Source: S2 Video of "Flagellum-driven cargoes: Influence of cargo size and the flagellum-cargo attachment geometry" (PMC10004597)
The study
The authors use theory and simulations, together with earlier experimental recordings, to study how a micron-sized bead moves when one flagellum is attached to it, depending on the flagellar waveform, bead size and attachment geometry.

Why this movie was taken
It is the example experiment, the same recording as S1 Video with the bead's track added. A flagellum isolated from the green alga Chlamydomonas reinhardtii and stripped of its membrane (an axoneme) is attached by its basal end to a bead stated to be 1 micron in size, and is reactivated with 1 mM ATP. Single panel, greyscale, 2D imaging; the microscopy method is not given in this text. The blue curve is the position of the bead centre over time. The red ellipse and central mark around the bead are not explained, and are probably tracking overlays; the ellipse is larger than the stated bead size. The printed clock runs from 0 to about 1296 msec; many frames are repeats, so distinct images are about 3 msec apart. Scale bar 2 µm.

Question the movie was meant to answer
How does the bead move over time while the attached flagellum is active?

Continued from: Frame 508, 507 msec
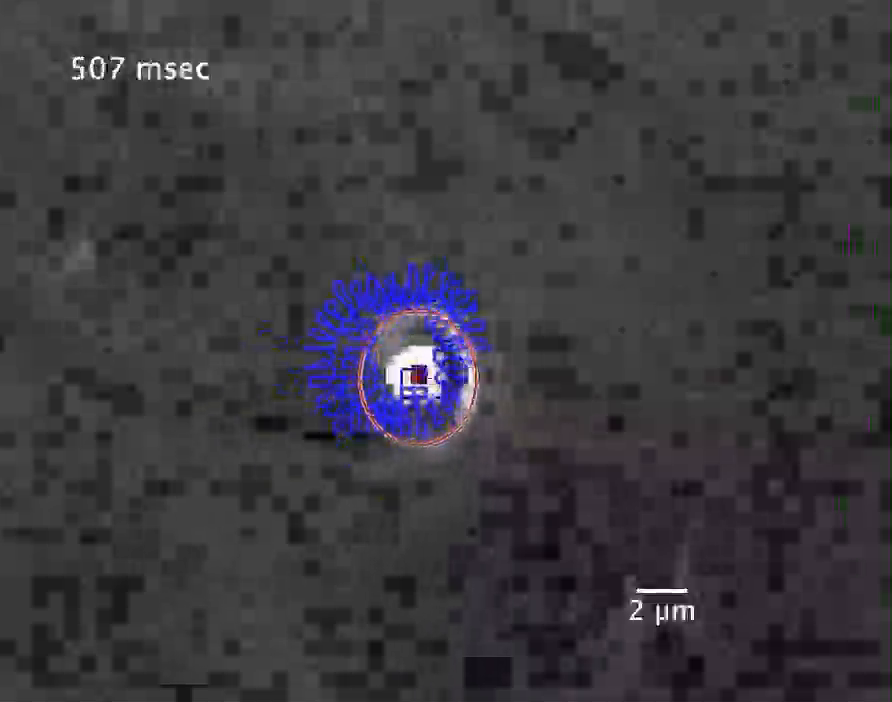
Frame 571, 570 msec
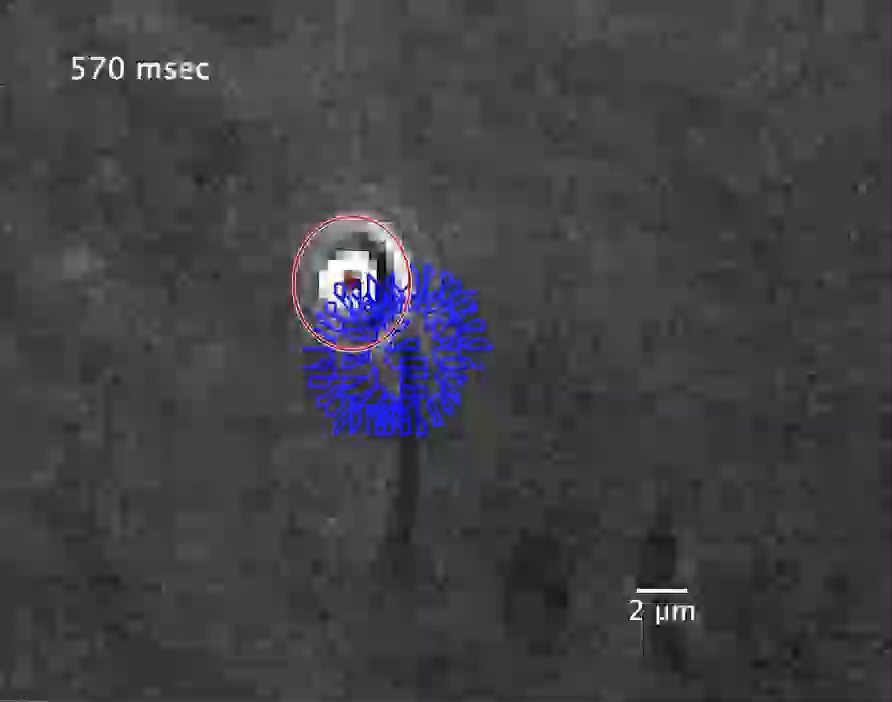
The axoneme keeps driving and turning the bead in the same sense, but the third lap does not retrace the other two. On the side where the earlier laps ran, the bead now passes about 2 µm farther in, close to their centre. By 570 msec it has emerged about 1 µm beyond the old path on another side. The circle has therefore shifted further. A steady fluid drift fits better than random jostling, though slightly unequal turning per beat could also move the centre.

The bead covers 4-4.4 µm in 63 msec, 65-70 µm/s, although ending in an outward phase of the stroke inflates this; averaged over beats it is 60-65. At 570 msec the axoneme is visible again, nearly straight, and still lines up about 2 µm to the side of the bead centre, so the attachment shows no obvious change. It has turned by roughly 10-15° since 561 msec. Straightness here falls slightly off a strict 9 msec schedule, as expected if the beat is near 110 per second, a period of 9.1 msec.

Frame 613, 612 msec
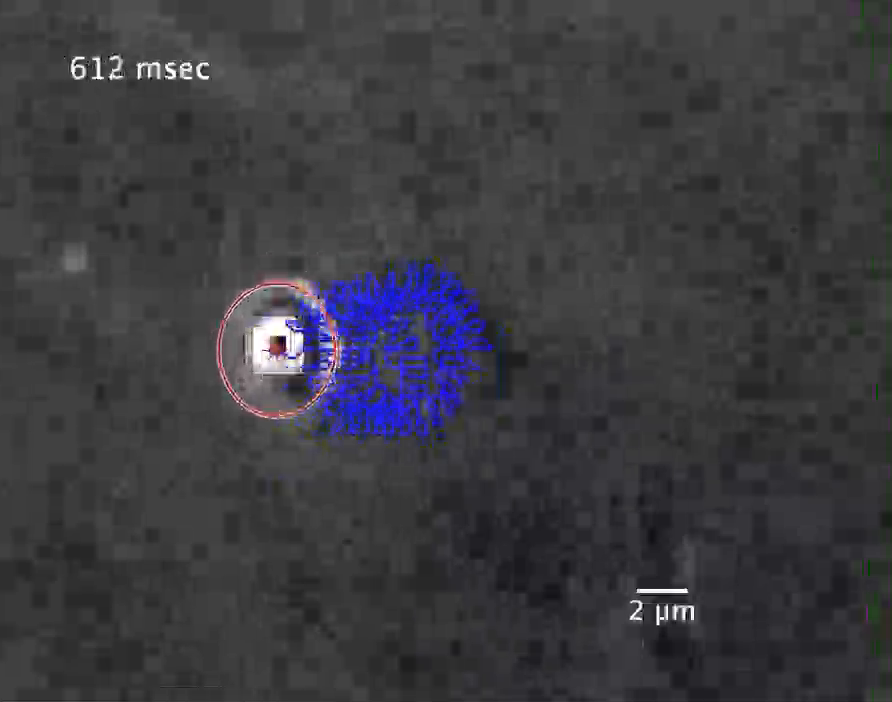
The axoneme keeps driving and turning the bead in the same sense, and the third lap now clearly runs outside the earlier ones on this side. By 612 msec the bead lies a little over 1 µm beyond the old path, having passed well inside it on the opposite side. An inward miss on one side and an outward one on the other fit a displaced circle better than a widened one. Slow fluid drift and slightly uneven turning per beat both remain possible.

The bead moves about 3.6-3.8 µm in 42 msec, but that again includes a swing within the beat. Averaged over beats it travels at about 65-70 µm/s, faster than the 45-50 on the opposite side of the second lap. The beat rate is almost unchanged, and the bead now heads roughly the way its circle is shifting, so an added drift probably explains the difference better than a stronger motor.

The visible part of the axoneme now reaches across the circle to its far side. Between 576 and 612 msec its direction from the bead turns by about 45-50°, about 12° per beat, so bead and axoneme still rotate together. Its full shape is too faint to judge.

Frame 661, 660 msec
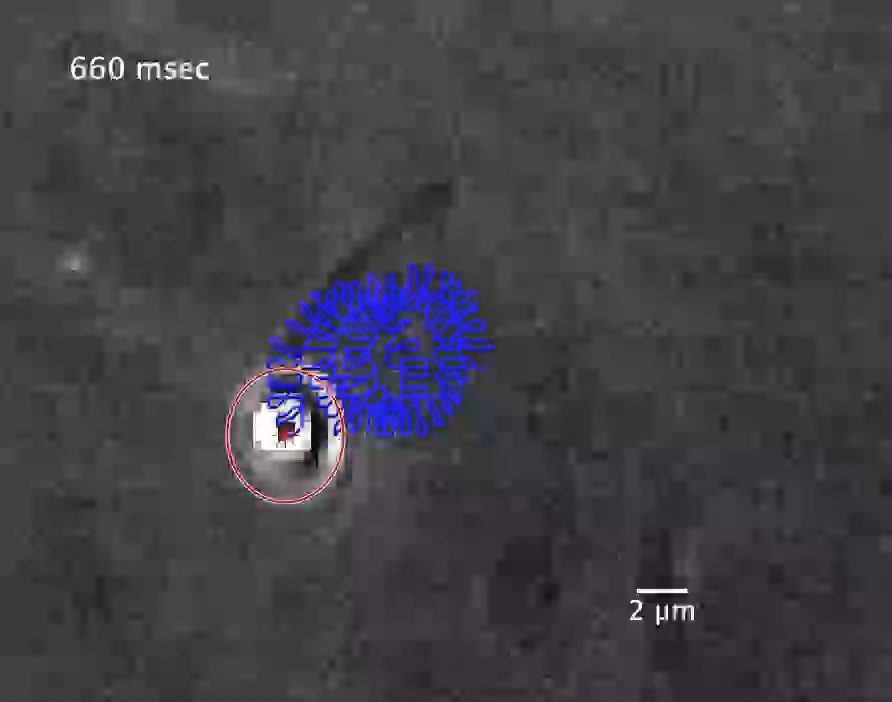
The axoneme keeps its regular stroke, driving the bead about 3 µm in 48 msec, 60-70 µm/s. At 636 and 645 msec, 9 msec apart, it is arched over the circle and the bead sits inward. By 651 msec its outer part has straightened and the bead has moved about 1 µm outward and slightly forward, as expected if unbending pushes the two ends apart. At 651 and 660 msec the extended shape recurs, its tip 11-12 µm from the bead, with the bead-to-tip line turned by about 15°. This again supports a beat of about 9 msec.

At 660 msec the axoneme rises behind the bead and bends inward before running straight, so standing curvature probably persists near the base.

The bead stays roughly 1 µm outside its earlier laps. It advances only about 30-35° around their centre while the axoneme turns roughly 55-60°, as expected for a circle of unchanged size that has been displaced.

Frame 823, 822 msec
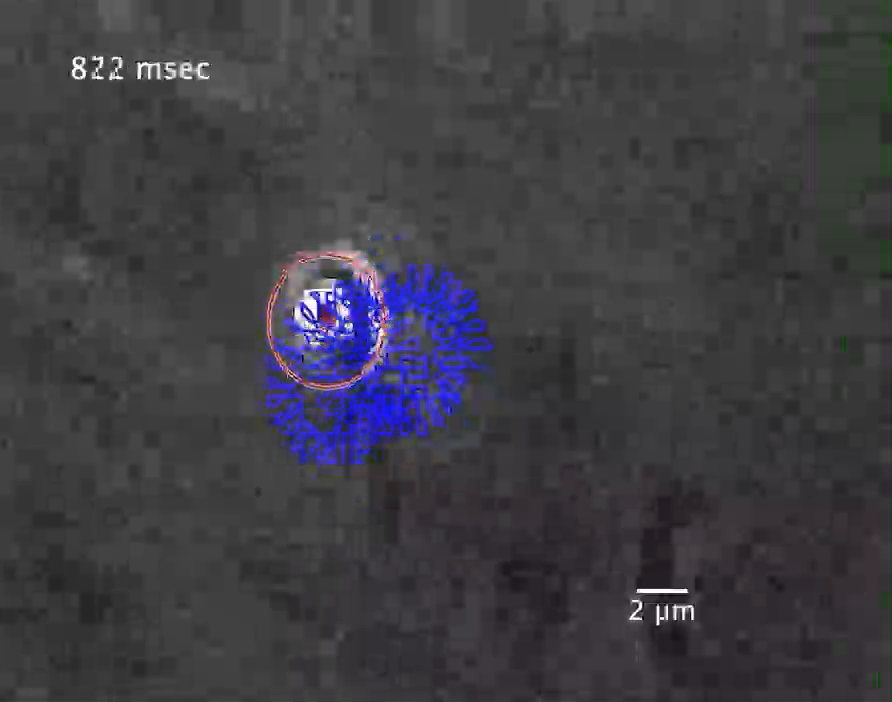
The axoneme keeps beating and turning steadily, carrying the bead through another two-thirds of a lap. The bead gains 1.3-2.4 µm every 27 msec, about three beats. Averaged over whole beats its path is about 8 µm, near 50 µm/s, slower than in the previous interval. It is slowest, about 45 µm/s, from 660 to about 740 msec, while it heads roughly against the circle's shift, as happened a lap earlier.

At 660, 687 and 714 msec the axoneme returns to almost the same straight shape, with its tip about 11 µm from the bead and the bead-to-tip line turned 30-35° each time. This supports the 9 msec beat and 11-12° of turn per beat.

This latest loop is again about 5 µm across, so the circle has been displaced, not widened. Its centre lies roughly 3.5 µm from the first lap's, and at 768 msec the bead crosses the middle of the earlier laps. A steady drift fits the recurring slow stretch best, although uneven turning could contribute.

After 741 msec the axoneme is too faint to follow, much as at 276 and 507, about one lap apart. Probably its contrast depends on orientation; the bead's continued motion argues against detachment.

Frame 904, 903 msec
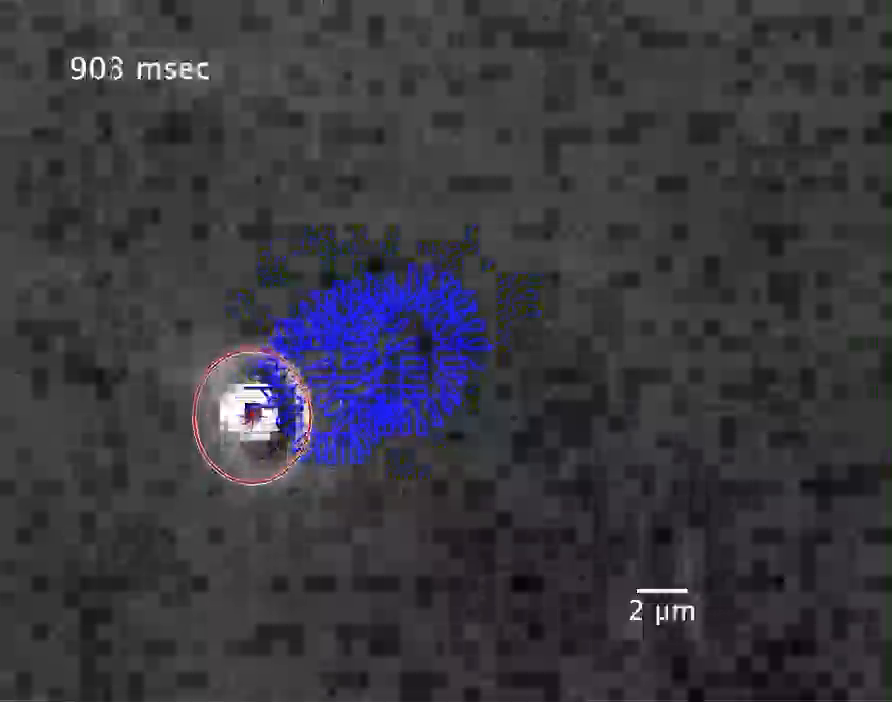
The axoneme must still be beating, because the bead keeps advancing and turning in its usual sense, although the filament itself is too faint to follow. At 822, 849, 876 and 903 msec, each three beats apart, the bead gains about 1.9, 1.4 and 1.8 µm; averaged over beats this is near 60 µm/s. The direction of its recoil turns by about 100° over nine beats, or 11° per beat. At 837 msec the bead sits about 1 µm closer to the loop's centre than at 849, fitting recoil followed by unbending. Drive per beat is thus holding, with no sign of ATP depletion.

The fourth lap now runs outside every earlier one, by nearly 1 µm at 903 msec. The loop's centre is still shifting roughly as before, as steady fluid drift would predict, although uneven turning remains possible.

My suggestion that orientation sets the axoneme's visibility now looks weaker, since at comparable positions near 612-645 msec it could be seen. Compression or defocus probably contributes.

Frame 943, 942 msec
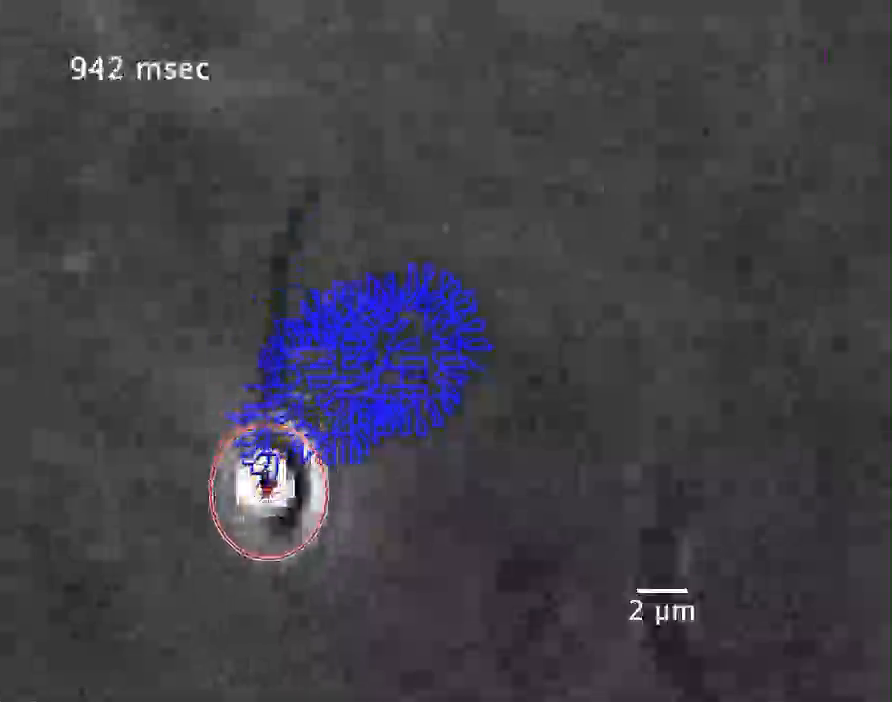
The axoneme is still attached and beating, and its reappearance answers the doubt left when it faded after 741 msec. At 930 msec it rises behind the bead and hooks over toward the inside of the loop, the same side as in earlier laps, so it has probably not rolled over. By 942 msec it has opened into a nearly straight filament with a slight inward curve near the tip, which lies about 10-11 µm from the bead, as in earlier straight phases.

Between 936 and 942 msec, as the axoneme opens, the bead moves about 1.4 µm away from the tip, as expected when unbending pushes the two ends apart. The total shift of 2.6-2.9 µm in 39 msec is therefore inflated by stroke phase. From 903 to 930 msec, three beats, the bead gains about 1.5 µm, or roughly 52-58 µm/s, matching the beat-averaged speed here.

The bead now lies more than 1 µm outside all earlier laps here, so the loop remains displaced; drift and uneven turning are still not separable.

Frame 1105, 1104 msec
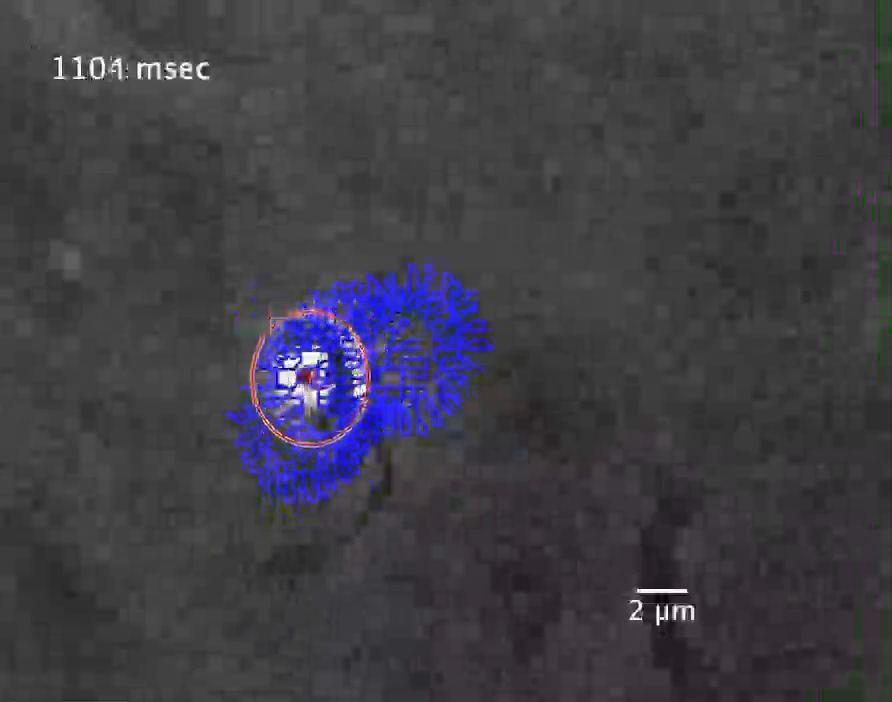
The axoneme is still beating and turning the bead in the same sense. At 996 msec it leaves behind the bead and hooks inward, and at 1104 msec the visible part shows nearly the same arch, rotated by about 130-140°. That is 11-12° for each of 12 beats, with waveform and attachment little changed, although the axoneme is too faint to follow between these views.

From 996 msec, views 27 msec apart put net speed at only 34-45 µm/s. Averaging over whole beats still gives only 40-50, so stroke phase is not the reason. The bead's recoil still repeats near 109 per second, so the beat itself has barely slowed. As on the same side of earlier laps, the bead is heading roughly against the shift of its circle, which would lower its speed.

The bead has cut back through its older tracks, closing much of a loop centred roughly 5 µm from the first lap's. The shift has kept roughly the same direction, at about 5 µm/s, more like steady fluid drift than jostling, though regularly uneven turning could mimic it.

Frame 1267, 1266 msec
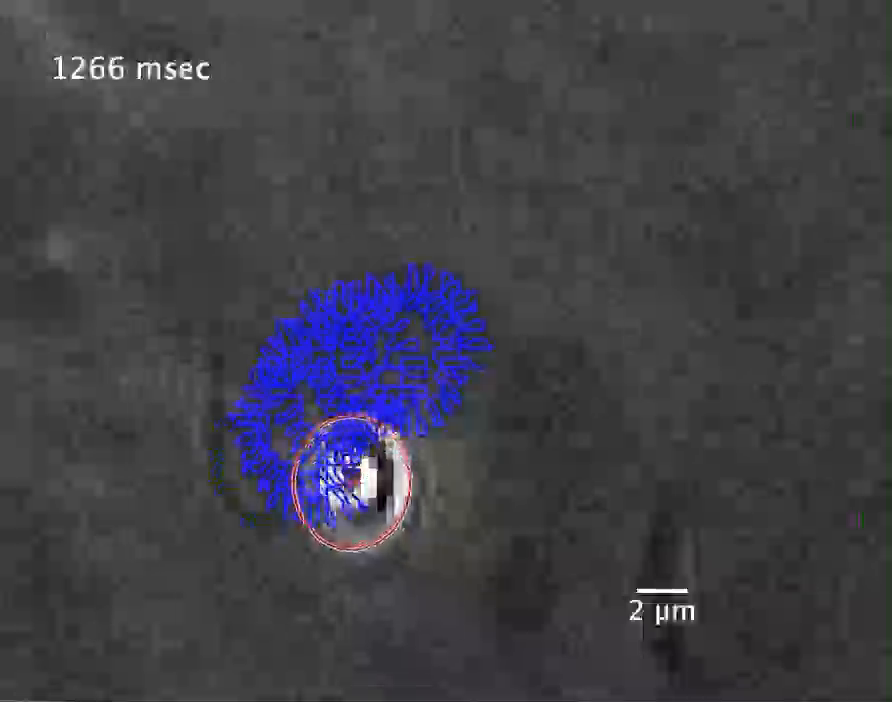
The axoneme is still beating, because the bead continues through more than half a lap with fresh teeth added to its track. The filament itself is mostly faint, but from about 1212 msec stretches of it show, arched behind the bead along the outer side of the loop, as in earlier laps.

The turning has not weakened. The bead's path turns by about 235-240° in 162 msec, or 13° for each of 18 beats, slightly above the mean, so standing curvature and attachment have probably not changed much.

Net speed between views 27 msec apart varies from about 33 to 64 µm/s, because these views catch different parts of the tooth. Averaged over beats it is near 60 µm/s, higher than in the previous interval, so the motor has not slowed.

The loop is still about 5 µm across, centred roughly 5 µm from the first. On one side its outer edge nearly retraces the previous lap, and elsewhere it reaches under 1 µm beyond. The centre is still moving at a similar rate, but in a somewhat different direction than before, so a perfectly constant drift is too simple.

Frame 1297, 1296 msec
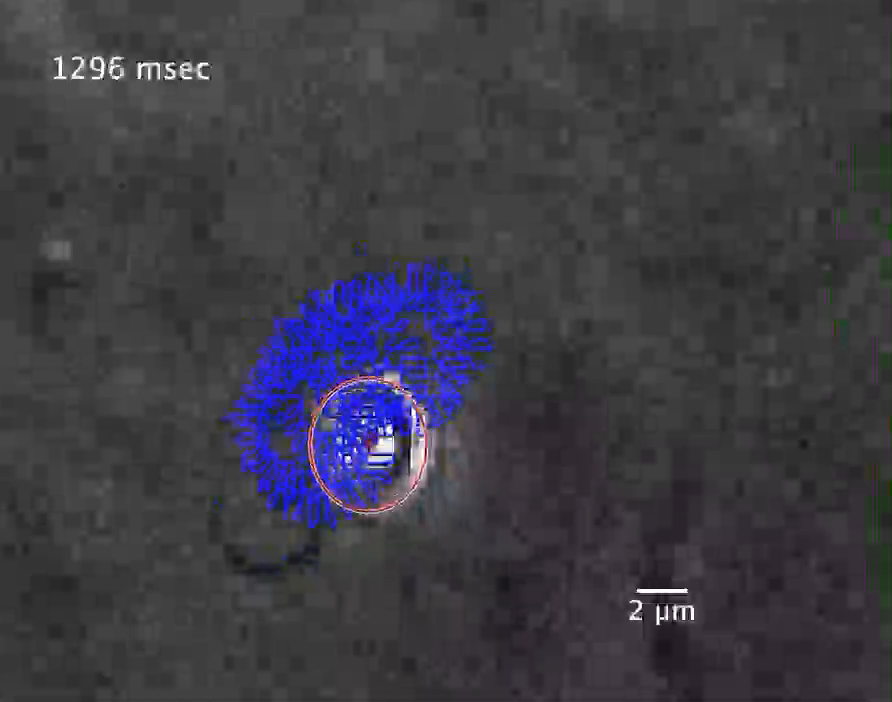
The axoneme is still beating at the end of the recording, and its clear reappearance shows that the motor remains attached. At 1272, 1281 and 1290 msec, 9 msec apart, it is extended, and the bead-to-tip line turns by about 15° each time, in the usual sense and at the upper end of the range. By 1296 msec it leaves behind the bead and hooks toward the inside of the loop, while the bead has stepped about 1.1 µm inward since 1290. The same waveform and recoil therefore persist, and the axoneme has probably not rolled over.

In the extended views the bead gains about 0.7-0.8 µm per beat, near 80 µm/s, because these catch the outer edge of the toothed path; from 1266 to 1296 msec, both inward phases, it averages about 50. Averaging over whole beats gives about 60 µm/s, so there is no slowing at the end.

After roughly 142 beats, each a large, mostly cancelled push and pull, the bead has made nearly five shifting laps. Neither the cause of the turning nor of the shift is settled.

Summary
A demembranated *Chlamydomonas* axoneme, attached by its basal end, drives a bead through viscous fluid. From other work, ATP-powered dyneins slide neighbouring doublets, and restrained sliding becomes bending. Here the axoneme was already beating by 3-6 msec: a bend moved outward from the bead and drew it about 1 µm back toward the tip, then unbending pushed it forward again by 9 msec. The bead's oscillation puts the beat at 110 per second on average, holding at about 108-112 throughout, as the paper states for this recording.

Each beat left a net advance of about half a micron and turned the pair by about 12.6° on average (locally 10-15°), always in the same sense. The pair completed half a circle by 141 msec and its first full turn by about 260 msec; later turns took about 245-280. The loops, about 5 µm across, kept their size while their centre shifted about 5 µm. The axoneme was often faint, but it was visible again at 942, 1104 and 1212-1296 msec, still attached and beating.

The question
The bead oscillates by about 1 µm with each beat, mostly across its path, while circling in one sense. It made nearly five laps and about 142 beats in 1296 msec. Averaged over whole beats it travels at about 53-58 µm/s, ranging from about 40-45 to 65-70 around each lap. Single views gave other values because they caught different parts of the beat. The image appears stretched by about 10-14% along one axis, so distances carry that uncertainty.

The movie answers the question clearly for this bead's path: 0-9 msec shows the oscillation, 141 msec the arc, 276 msec the closed lap, and 822 and 1296 msec the displaced laps. It answers only partly how the axoneme produces that path, because the axoneme is often faint, the junction is hidden and only one bead is shown.

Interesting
1. The laps shift mostly one way, by about 5 µm. The bead is fastest when heading along the shift and slowest against it. Steady turning plus a translation of about 5 µm/s reproduces the path much better than the measured unevenness in turning alone. Yet a background speck moves only about 1.5 µm, in a somewhat different direction, so uniform fluid drift is not established. Confidence: high for the shift, moderate for an added translation, low for its cause. Test: track added passive particles at several depths.

2. The pair turns at about 24 rad/s. Free wild-type axonemes circle at about 30 rad/s because of their standing curvature [PMC4924999], so that curvature could supply most of the turning. The authors' simulation of a bead attached asymmetrically to a flagellum without standing curvature also curves its path (S4 Video), so both causes may act. Confidence: moderate for curvature as the main cause. Test: attach beads off-centre to *mbo2* axonemes, which have little standing curvature.

3. The turning sense never reverses, and visible hooks curl toward the loop's inside. The axoneme has probably not rolled over, perhaps because planar beating or a nearby surface stabilises it. Confidence: moderate, given the faint intervals. Test: image in three dimensions at different distances from the glass.

